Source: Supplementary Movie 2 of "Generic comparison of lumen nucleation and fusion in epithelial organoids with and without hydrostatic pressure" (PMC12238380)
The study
The authors compare how fluid-filled lumens appear and change over time in three cultured systems (MDCK cysts, mouse pancreatic spheres and a mouse epiblast model), using microfabricated cavities, live imaging and theory.

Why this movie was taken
It is part of the description of the early stage in unperturbed MDCK II (dog kidney epithelial) cells. It follows cells that start separate and come into contact; a companion movie follows cells after a division. Green is E-cadherin-GFP, marking cell-cell junctions; red is podocalyxin (mScarlet-tagged in the listed line), marking the apical side and used as the lumen readout. Single panel, live spinning-disk imaging at 37 °C and 5% CO2. The printed clock (hh:mm:ss) runs from 00:00:00 to 09:40:00 over 30 frames, so about 20 min per frame if evenly spaced (the methods state acquisition every 5 min). Scale bar 10 µm.

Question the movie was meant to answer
When separate MDCK cells meet, how do the junction marker and the apical marker change in place and amount, does a lumen appear, and if so where and when?

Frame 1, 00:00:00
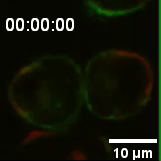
Two MDCK cells have just begun to touch, and their apical marker still faces away from the contact. Each is a rounded kidney epithelial cell about 14 µm across. E-cadherin binds its counterpart on the neighbour and, through catenins, couples to actin, so a contact can spread into a junction. Podocalyxin is a heavily sialylated, negatively charged apical protein whose charge is thought to help keep facing membranes apart. In other MDCK work, podocalyxin on the outer surface is endocytosed and carried by Rab11/Rab8 vesicles to a shared site between cells, where a lumen opens as ions and water enter. The movie tests whether cells that meet, rather than divide, build such a site, and where.

At present the cells meet over only a few micrometres, and clefts flank the touching membranes. E-cadherin is spread thinly around both cells, with patches on free membrane and only modest signal at the contact, so a mature junction has not formed. Podocalyxin forms a strong cap on one cell's far side and weaker patches on the other's. Both cells are therefore already asymmetric, though whether contact caused this cannot be told from one frame. No podocalyxin-lined space separates them: there is no lumen in this plane. Other cells lie close by and may join later.

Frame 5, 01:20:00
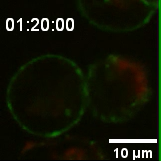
The two cells hold their contact but still have no shared apical site, and their polarity has diverged. One cell lost its outward podocalyxin patches by 00:40, after its far membrane looked folded at 00:20. It is now rounder and ringed by nearly continuous E-cadherin, with only faint internal podocalyxin haze. Endocytosis could clear the patches this fast, but no vesicles are resolved, and the cell may simply have turned them out of the plane. Contact is not required for such a loss: a lone MDCK cell in the study's companion movie also clears its outward podocalyxin, between 00:20 and 01:20. The partner keeps its podocalyxin cap facing away from the contact, now broader and more diffuse, probably partly because the plane grazes that cell's sloping surface.

Bright E-cadherin clusters appeared at 00:40 and 01:00, but just inside the partner, beside the contact rather than along it, and they have gone by 01:20. They may be membrane folds or internalised cadherin. On the contact line itself E-cadherin stays only about 1.1 to 1.3 times as bright as on the rounder cell's free membrane, no more than two touching membranes could give by overlapping. Neither an enriched junction, a podocalyxin focus nor a lumen is visible there, so touching alone has not yet reoriented either cell.

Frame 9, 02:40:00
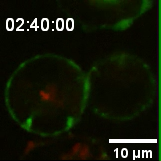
Both cells have now lost the podocalyxin they displayed away from the contact in this plane, while their junction has begun to form. The partner's cap tightened at 01:40. At 02:00 it was a compact patch bordered by E-cadherin and indented into the cell, but its signal had not fallen and its centre had swung about 45° around the outline. By 02:20 it had vanished, leaving a short-lived E-cadherin fold and no rise in internal podocalyxin haze. The swing and the sudden loss point to cell rotation or leaving the plane at least as much as to contraction and internalisation.

The rounder cell gained a podocalyxin focus well inside its outline at 01:40. It became two clusters, then one small cluster with haze near the cell's centre by 02:40, consistent with a moving endosomal store. The store carries more signal than this cell's earlier patches did, so they cannot be its only visible source: membrane outside the plane or new synthesis probably contributes. The foci do not yet approach the contact.

E-cadherin now forms a nearly continuous band about 8 µm long there, about twice as bright as free membrane, which two closely apposed membranes could give without much enrichment. Bright E-cadherin folds also persist on this cell's free membrane. No podocalyxin-lined lumen has opened.

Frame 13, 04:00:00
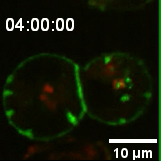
The two cells are tightening their contact into a straight junction while both now hold podocalyxin inside. E-cadherin at the contact was short and uneven at 03:00, sharpened by 03:40, and by 04:00 forms a continuous, bright line about 9 µm long. Clustered cadherin coupled to actin probably lets the contact zip outward and flatten.

In the partner, hazy E-cadherin patches near its outer membrane give way to bright internal bodies, some ring-like, by 03:40. A podocalyxin focus appears beside them, and by 04:00 there are two podocalyxin pools, the deeper one partly overlapping E-cadherin. This suggests endosomes carrying both proteins and favours internalisation of its earlier cap, although arrival from another plane remains possible. E-cadherin also persists in inward tabs on both free surfaces.

The rounder cell's podocalyxin dimmed, then returned as central clusters, possibly by moving through focus. Neither store has reached the contact, and no lumen is visible: junction growth still precedes apical delivery.

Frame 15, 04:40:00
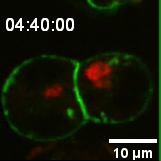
Both cells are now turning their internal podocalyxin toward the junction, the first sign of shared apical orientation. In the partner, one bright store about 5 µm across replaces the two pools, and its near edge comes within about 2 µm of the contact. The store carries about six times the signal of the two 04:00 pools, so it is more than those pools merging: podocalyxin has probably gathered from fine vesicles and from above or below the plane, and new synthesis may add to it. The rounder cell's smaller cluster lies closer to the contact too, about 5 µm from it instead of nearly 7 µm at 04:00. Microtubule-based clustering of recycling endosomes near a reoriented centrosome could do this, but whole-cell rotation or movement through the focal plane could contribute.

The partner's bodies carrying E-cadherin fade as the podocalyxin store grows, suggesting that the two cargoes are being sorted apart, although those bodies may have left the plane.

The junction lengthens to about 11–12 µm and closes a cleft at one end. It now bows into the rounder cell, perhaps because pressure or cortical tension differs between the cells. Several discrete E-cadherin tabs on that cell's free surface disappear or flatten. Podocalyxin remains intracellular, and no lumen is visible.

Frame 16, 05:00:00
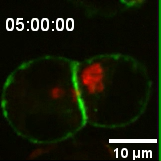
Podocalyxin has reached the junction for the first time, marking a candidate site for a shared apical surface. A patch about 2–3 µm long now lies near the middle of the contact, mostly on the rounder cell's side and partly overlapping E-cadherin. That cell's internal cluster meanwhile shrinks to a single focus about 2 µm wide, so part of its store was probably carried to the contact. Whether the vesicles have fused or are only docked beneath the membrane is unresolved, and material entering from another plane could also contribute.

E-cadherin dips locally at the overlap while staying bright on either side, a possible first sign of junction proteins giving way to apical membrane. The partner's larger store moves to within about 1.5 µm of the contact but remains inside.

The junction lengthens to nearly 13 µm and straightens, suggesting that the earlier imbalance in tension or pressure has eased. The E-cadherin bodies near its end have gone from this plane. No open lumen is visible.

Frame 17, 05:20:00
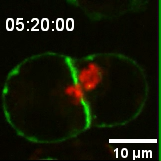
The two cells are now converting the middle of their junction into an apical patch. E-cadherin, only dimmed there at 05:00, has almost disappeared over about 3.5 µm, and podocalyxin fills the gap while both flanking junction segments stay bright. In other MDCK work, apical vesicles fuse at such a site and polarity proteins push adhesion complexes to its edges. Cadherin may be displaced sideways or internalised here, and this plane cannot separate the two.

The new podocalyxin lies on the contact and the rounder cell's side of it. That cell's separate focus has gone, and a lobed cluster about 3–4 µm across now joins the contact, which fits delivery of its internal store. The patch and cluster together carry more than twice the signal that the focus and first patch held at 05:00, however, while the partner's store has not dimmed. Much of the increase has therefore come from outside this plane, or is newly made. The partner's larger store comes within about 0.5 µm of the junction but still lies mostly inside, beside the gap, with a small E-cadherin overlap at its near end.

The whole contact lengthens to about 15 µm, so adhesion spreads outward while its centre is cleared. No dark, podocalyxin-lined space is resolved, so an apical site precedes any visible lumen.

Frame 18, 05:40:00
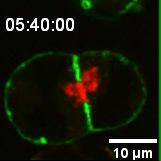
The two cells are consolidating a shared apical patch between them. Podocalyxin, a lobed cluster at 05:20, now forms a bright, continuous bar along the contact, about 4 µm long and 1 µm wide. It fills an E-cadherin gap that has widened from about 3.5 to nearly 5 µm, with sharp boundaries at both ends. Vesicles are probably fusing with, or docking densely along, both facing membranes while cadherin is excluded to the edges.

The rounder cell is not yet emptying: lobes trail inward from the bar, and podocalyxin on its side of the contact brightens by more than half, so vesicles are still gathering there or coming into the plane. The partner's store changes from a compact mass to a looser, patchy cluster whose near side now abuts the bar. It loses about a quarter of its signal as the bar gains, consistent with the partner starting to contribute, though a focal shift could also alter it.

The contact straightens and reaches about 16 µm, and the outer clefts become shallower, as expected if adhesion and lowered contact tension compact the pair. The bar shows no dark split, and the dark spots in the partner's store are probably spaces between vesicles, so no lumen is resolved.

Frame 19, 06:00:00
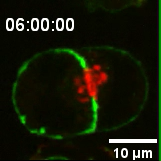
The two cells are expanding their shared apical patch, and one of the stores beside it is being drawn down. The podocalyxin bar grows from about 4 to 6.5 µm long and from about 1 to 1.5 µm wide, and the E-cadherin gap lengthens with it. Bright junction segments abut both ends of the bar, with only slight overlap. Fusion of podocalyxin vesicles probably adds membrane while cadherin is kept at the borders.

The rounder cell's trailing lobes break into dimmer, separate spots, and its side loses about a third to a half of its podocalyxin signal as the contact gains about a third, which fits delivery from that cell. The partner's store opens into a loose cluster of vesicle-like bodies touching the bar, but its total signal hardly changes. It is therefore rearranging against the contact without measurable net delivery in this interval, unless material from another plane is replacing what it gives.

The contact bulges into the partner and its E-cadherin curves around the rounder cell's shoulders, so the partner seems to be spreading over its neighbour, perhaps through unequal cortical tension. The bar's core looks slightly dimmer in places, possibly two facing membranes beginning to part, but no open lumen is resolved.

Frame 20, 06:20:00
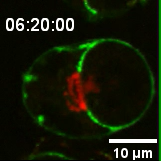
The two cells have reversed the curvature of their contact while enlarging the apical patch within it. The partner is now nearly spherical and bulges into its neighbour, which tapers around its shoulders. The partner's cortical tension or internal pressure has probably risen. Early mitotic rounding could do this, but no chromosomes are labelled, and rotation or a focal shift could contribute. The partner's apparent spreading at 06:00 was therefore transient.

The podocalyxin bar lengthens from about 6.5 to 8 µm, and E-cadherin still stops sharply at its ends. The partner's store loses at least two-thirds of its signal and becomes a diffuse cloud. The bar does not brighten to match and the total in this plane falls by about 30%, so delivery alone cannot explain the loss; dispersal or movement out of focus must contribute. Dispersal would suit a cell entering mitosis: in the study's companion movie, a lone cell's bright podocalyxin store fades by about 90% within 40 minutes as it divides.

In the neighbour, separate spots give way to strands behind the bar, one joining it near the end to enclose a dark slit less than 1 µm wide. This could be a nascent lumen between parting apical membranes, or cytoplasm between tubular recycling endosomes. Because the bar follows the junction line and the strands lie on the neighbour's side, an open lumen remains unproven.

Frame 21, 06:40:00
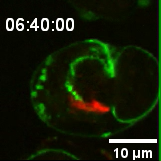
The partner is probably dividing, which supports mitotic rounding as the cause of its spherical shape at 06:20. It has stretched from about 15 to 19 µm, and E-cadherin-lined membrane pinches in from two opposite sides, leaving an unbroken cytoplasmic bridge about 6 µm wide. An actomyosin ring would drive this. Chromosomes are unlabelled, so a deep fold or a third cell remains possible, but the open bridge argues for cytokinesis. One prospective daughter pushes into the neighbour, whose membrane wraps around it.

The furrow is deeper on the side away from the apical patch and shallower where podocalyxin ends. In other epithelia, furrows ingress toward the apical side, placing the midbody there.

The podocalyxin patch stays about 8 µm long but has swung to one flank of the inner daughter. Beaded E-cadherin abuts and slightly overlaps it, so the junction is being remodelled. The slit is gone, favouring a gap between endosomes or a change of plane over a stable lumen; no lumen is resolved.

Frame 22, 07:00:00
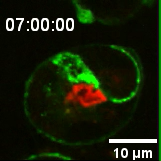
The cells have drawn into one compact, smooth-outlined cluster, and their apical patch has changed from a bar into a broad zone that may be opening. Podocalyxin stays about 8 µm long but now spans about 5 µm in depth, enclosing a dark pocket about 1.5–2 µm wide. This is the best lumen candidate so far, consistent with facing apical membranes parting as fluid enters. Cytoplasm between endosomes, or an oblique cut through folded membrane, could look similar.

Beside it, E-cadherin forms a porous sheet about 11 µm long, brightest where it abuts podocalyxin with little overlap. A tilted junction seen partly face-on, with cadherin concentrated at the apical border, probably explains this.

The deep clefts have closed, and one cell wraps thinly around the other. Only two large cell bodies are evident, with no furrow or second daughter, so the division inferred at 06:40 remains unconfirmed: cytokinesis may have finished with a daughter out of plane, or that furrow was a fold.

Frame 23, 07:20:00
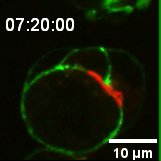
The cluster now contains at least three cells meeting at one podocalyxin patch, so the apical site is shared by more than the original pair. A wedge-shaped cell and a flatter profile on each side cap a large, nearly spherical cell about 21 µm across. A new junction about 7 µm long separates the wedge from one flank and ends in a bright E-cadherin focus against the podocalyxin, probably where the three cells meet at the apical border. This supports the division inferred at 06:40, with the new daughter interface reaching the apical site, though a cell entering from another plane could look the same.

Podocalyxin has narrowed from a broad zone to a curved band about 10 µm long and 1 µm thick. The pocket seen at 07:00 is gone, which weakens it as a stable lumen: it collapsed, or that plane cut the membrane obliquely. Only a dim spot under 1 µm remains in the wider end, so no lumen is resolved. The large cell's roundness could reflect its own mitotic rounding, but no chromosomes are labelled.

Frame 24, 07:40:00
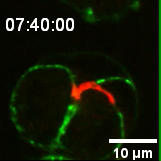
The large round cell has probably just divided, which supports mitotic rounding as the reason for its near-spherical shape at 07:20. Two smaller cells now fill its place, separated by an E-cadherin interface about 9 µm long that was absent 20 minutes ago. Rotation could have brought an existing junction into this plane, but the loss of the single 21 µm outline argues for cytokinesis. The interface is broad and looks double near its apical end, perhaps because the daughter membranes are not yet fully apposed or the sheet is tilted.

The interface points at the podocalyxin band and stops about 1–2 µm short of it, so both daughters probably inherit part of the existing apical surface. With two cells capping them, at least four cells now border this site, as expected if both founders divided.

Podocalyxin spans about 11–12 µm and thickens to about 1.5 µm where the capping cells' junction meets it. It forks slightly there, but no open lumen is resolved.

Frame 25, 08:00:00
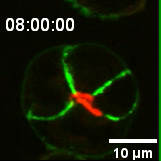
The cluster has organised into a four-cell rosette around one apical site, supporting the count of at least four inferred at 07:40. Four E-cadherin junctions, about 7–10 µm long, radiate from the podocalyxin to the periphery, and the outline is now round, about 24 µm across. Cortical tension and spreading adhesion probably compact the group. E-cadherin is bright on these junctions and dim on the outer surface, so lateral and free basal membranes are now more distinct.

The junction resembling the new daughter interface is now a thin single line that reaches the podocalyxin, as expected if the sister membranes have closed together, although the cluster has also turned or been cut differently.

Podocalyxin shortens from about 11–12 to 7–8 µm and splits into two strands, whose ends approach separate junctions around one cell. A dark seam under 0.5 µm wide lies between them. Facing apical membranes may be starting to part, but overlapping membrane folds could look the same, so an open lumen remains unproven.

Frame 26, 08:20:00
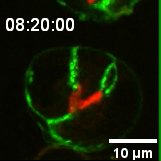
The cells keep one shared apical site while the cluster turns or rearranges around it, and the lumen has still not clearly opened. Podocalyxin now forms two arms meeting in a V, each about 5.5 µm long, whose outer ends abut or slightly overlap E-cadherin junctions. One arm is bright and compact. The other is broader and dimmer, as expected of apical membrane seen obliquely. The dark seam at 08:00 has gone, so it was not a stable lumen in this plane.

The four-cell rosette has become three large profiles. Between two of them, E-cadherin outlines a lens about 6 µm long and 2 µm wide that reaches the apical site. It is probably the narrow end of the fourth cell, though separated lateral membranes could look similar. It lacks podocalyxin, which argues against an apical lumen there.

Another junction has broadened to about 1.5 µm and looks beaded, probably because the plane cuts it at a tilt and exposes cadherin clusters. E-cadherin also brightens along one side of the periphery, where a thin cell edge may wrap its neighbours.

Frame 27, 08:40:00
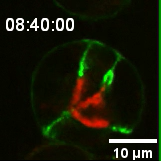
The four cells now show one branched apical site running along their shared interfaces, still without a clear lumen. Podocalyxin forms three arms, about 6, 7 and 8 µm long, that spread from a common vertex toward three E-cadherin junctions; the fourth junction nearly reaches the vertex itself. The long lower arm and its junction are new to this plane. Rotation or a focal shift probably revealed much of this membrane, though vesicle delivery may have added some.

The dark wedges between arms continue into cell bodies, so they are probably cytoplasm. Facing apical membranes therefore appear to remain pressed together, as a star-shaped cleft fluid could later open.

The E-cadherin lens has shrunk to a ring about 3 µm long, with a thin line outside it. With a fourth cell now evident elsewhere, separated lateral membranes zipping shut from the periphery seem likelier than my earlier narrow-cell interpretation, although a plane change could contribute. E-cadherin is brightest near the apical ends of the two upper junctions, consistent with adhesion concentrating at the apical border.

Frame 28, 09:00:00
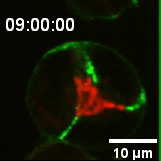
The cells have gathered their apical membrane into a compact hub, which now encloses the best lumen candidate since 07:00. Podocalyxin, spread along three arms at 08:40, forms a mesh about 4–5 µm wide and 8 µm long, with a thin tail running to one junction. A dim pocket about 1–1.5 µm wide and 2.5 µm long, with a smaller one beside it, is bordered by podocalyxin on nearly all sides. The 08:40 wedges, by contrast, opened into cytoplasm. Fluid may be parting the facing membranes at several points, but an oblique cut through folded apical membrane could also produce this mesh. Persistence would help decide.

Three E-cadherin junctions end at or beside the podocalyxin, with almost no overlap, so the apical-lateral border holds even as the cluster turns or is cut differently. The fourth cell is probably the thin wedge under the broad E-cadherin sheet at the periphery, bounded by a tilted, hazy interface. The E-cadherin ring is gone from this plane, consistent with lateral membranes having closed, though rotation could also remove it.

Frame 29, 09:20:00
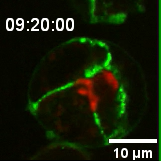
The cells still share one apical site, but the pocket enclosed by podocalyxin at 09:00 has not persisted, so it was not a stable lumen in this plane. Podocalyxin now forms a branched strand about 7 µm long and a separate patch about 4 µm long, on either side of a dark space 3–4 µm wide. That space continues into cytoplasm between two lateral junctions, so it is probably the tip of a narrow fourth cell rather than fluid. Faint podocalyxin across the tip suggests that the two parts join just above or below the plane.

The junctions have taken up new directions around the centre: three main ones at 09:00 are now four. They can be matched as a turn of the whole cluster, but no single angle brings the two patterns into register, so one-way rotation is only one reading. With 20 minutes between views, tilt, a focal shift or cells changing places could do the same. Two junctions beside the apical site are broad and beaded, as expected if cadherin clusters are seen obliquely. E-cadherin still abuts podocalyxin with little overlap, so the apical border survives the movement. A short podocalyxin prong entering one cell may be a recycling endosome awaiting delivery, or a membrane fold.

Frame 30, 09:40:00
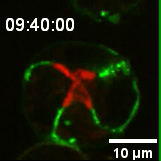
The four cells now share a continuous, four-armed apical site, which supports the narrow fourth cell inferred at 09:20. The strand and separate patch of podocalyxin have become arms about 4–6 µm long that meet near the centre, each ending at or just short of one E-cadherin junction. Rotation or a change of plane probably revealed much of this arrangement, but the apical-lateral border again survives it.

The wedge-shaped cell points between two arms, with faint podocalyxin across its tip. This encloses a dim triangle about 3 µm wide, which could be a small fluid space or that cell's apical membrane seen obliquely. The second is likelier, since podocalyxin haze fills the triangle.

Two E-cadherin bodies about 1 µm across inside this cell may be endocytosed junction material or membrane folds. By 09:40, apical delivery and junction clearing, first seen around 05:00–05:20, have built a shared apical site between the cells, but no stable open lumen is proven in this plane.

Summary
Two MDCK cells that met, rather than divided, built one apical site inside their contact and kept it while they multiplied. At 00:00 they barely touched, with podocalyxin on surfaces facing away from each other. These patches left the plane by 02:20, and internal podocalyxin stores became visible from 01:40, probably partly through endocytosis. A lone cell in the companion movie does both without a neighbour, so contact is not needed for this inward shift. E-cadherin gathered into a continuous junction by 02:40–04:00, probably stabilised by actin. The stores neared the contact by 04:40, podocalyxin reached mid-junction at 05:00, and E-cadherin cleared there by 05:20, more than an hour before the first probable furrow at 06:40. The site therefore did not come from a division of this pair; in mouse embryonic stem cells too, cadherin adhesion can place it without division (PMC9753465). The patch reached about 8 µm by 06:20 with cadherin at its edges. Two probable divisions (around 06:40 and 07:20–07:40) gave a four-cell rosette by 08:00 around one podocalyxin-rich centre. Until 09:40 its arms changed from view to view, through turning, rearrangement or a change of plane.

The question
Partly answered. At the contact, E-cadherin is at most 1.4 times as bright as on the rounder cell's free membrane until 02:00, about twice by 02:20–02:40, three times at 04:00 and four times by 05:00, then disappears mid-contact where podocalyxin accumulates (3 µm gap at 05:20, over 8 µm at 06:20). Podocalyxin passes from outward caps to internal stores to a shared patch. If podocalyxin at the contact is the lumen readout, a lumen site nucleates near the middle of the junction at 05:00–05:20, about five hours after the movie starts; in the companion movie a site appears about an hour after cleavage. An open, fluid-filled lumen is not shown: pockets at 06:20, 07:00 and 09:00 did not persist, and they and the 09:40 triangle keep half or more of the rim's podocalyxin signal, whereas clearly open lumens in older MDCK cysts of the study fall to about a fifth or less. Blur in one plane cannot exclude narrow spaces, and amounts are relative.

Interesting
1. Delivery was unequal. At 05:00 the rounder cell's store lost about as much signal as the first contact patch gained, while its partner's larger store stayed full until after 05:20. One cell may initiate the site and cue the other. Yet by 05:20 the patch and adjoining cluster held more than that store had, so other sources in depth must add. Confidence is moderate. Volumetric imaging of pairs carrying differently tagged podocalyxin would test this.

2. The apical patch may orient division. At 06:40 the furrow was shallower where podocalyxin ended, and the likely daughter interfaces later reached the podocalyxin, so both daughters could inherit apical surface. Confidence is low to moderate, because chromosomes were unlabelled. Histone and midbody markers, plus spindle misorientation, would test it.

3. Mitosis may scatter the undelivered store while sparing the patch. As the partner rounded at 06:20, its store lost at least two-thirds of its signal while the bar lengthened; a lone cell's store also faded as it divided. Confidence is low to moderate, since focus could mislead. A chromosome marker with volumetric podocalyxin would test it.

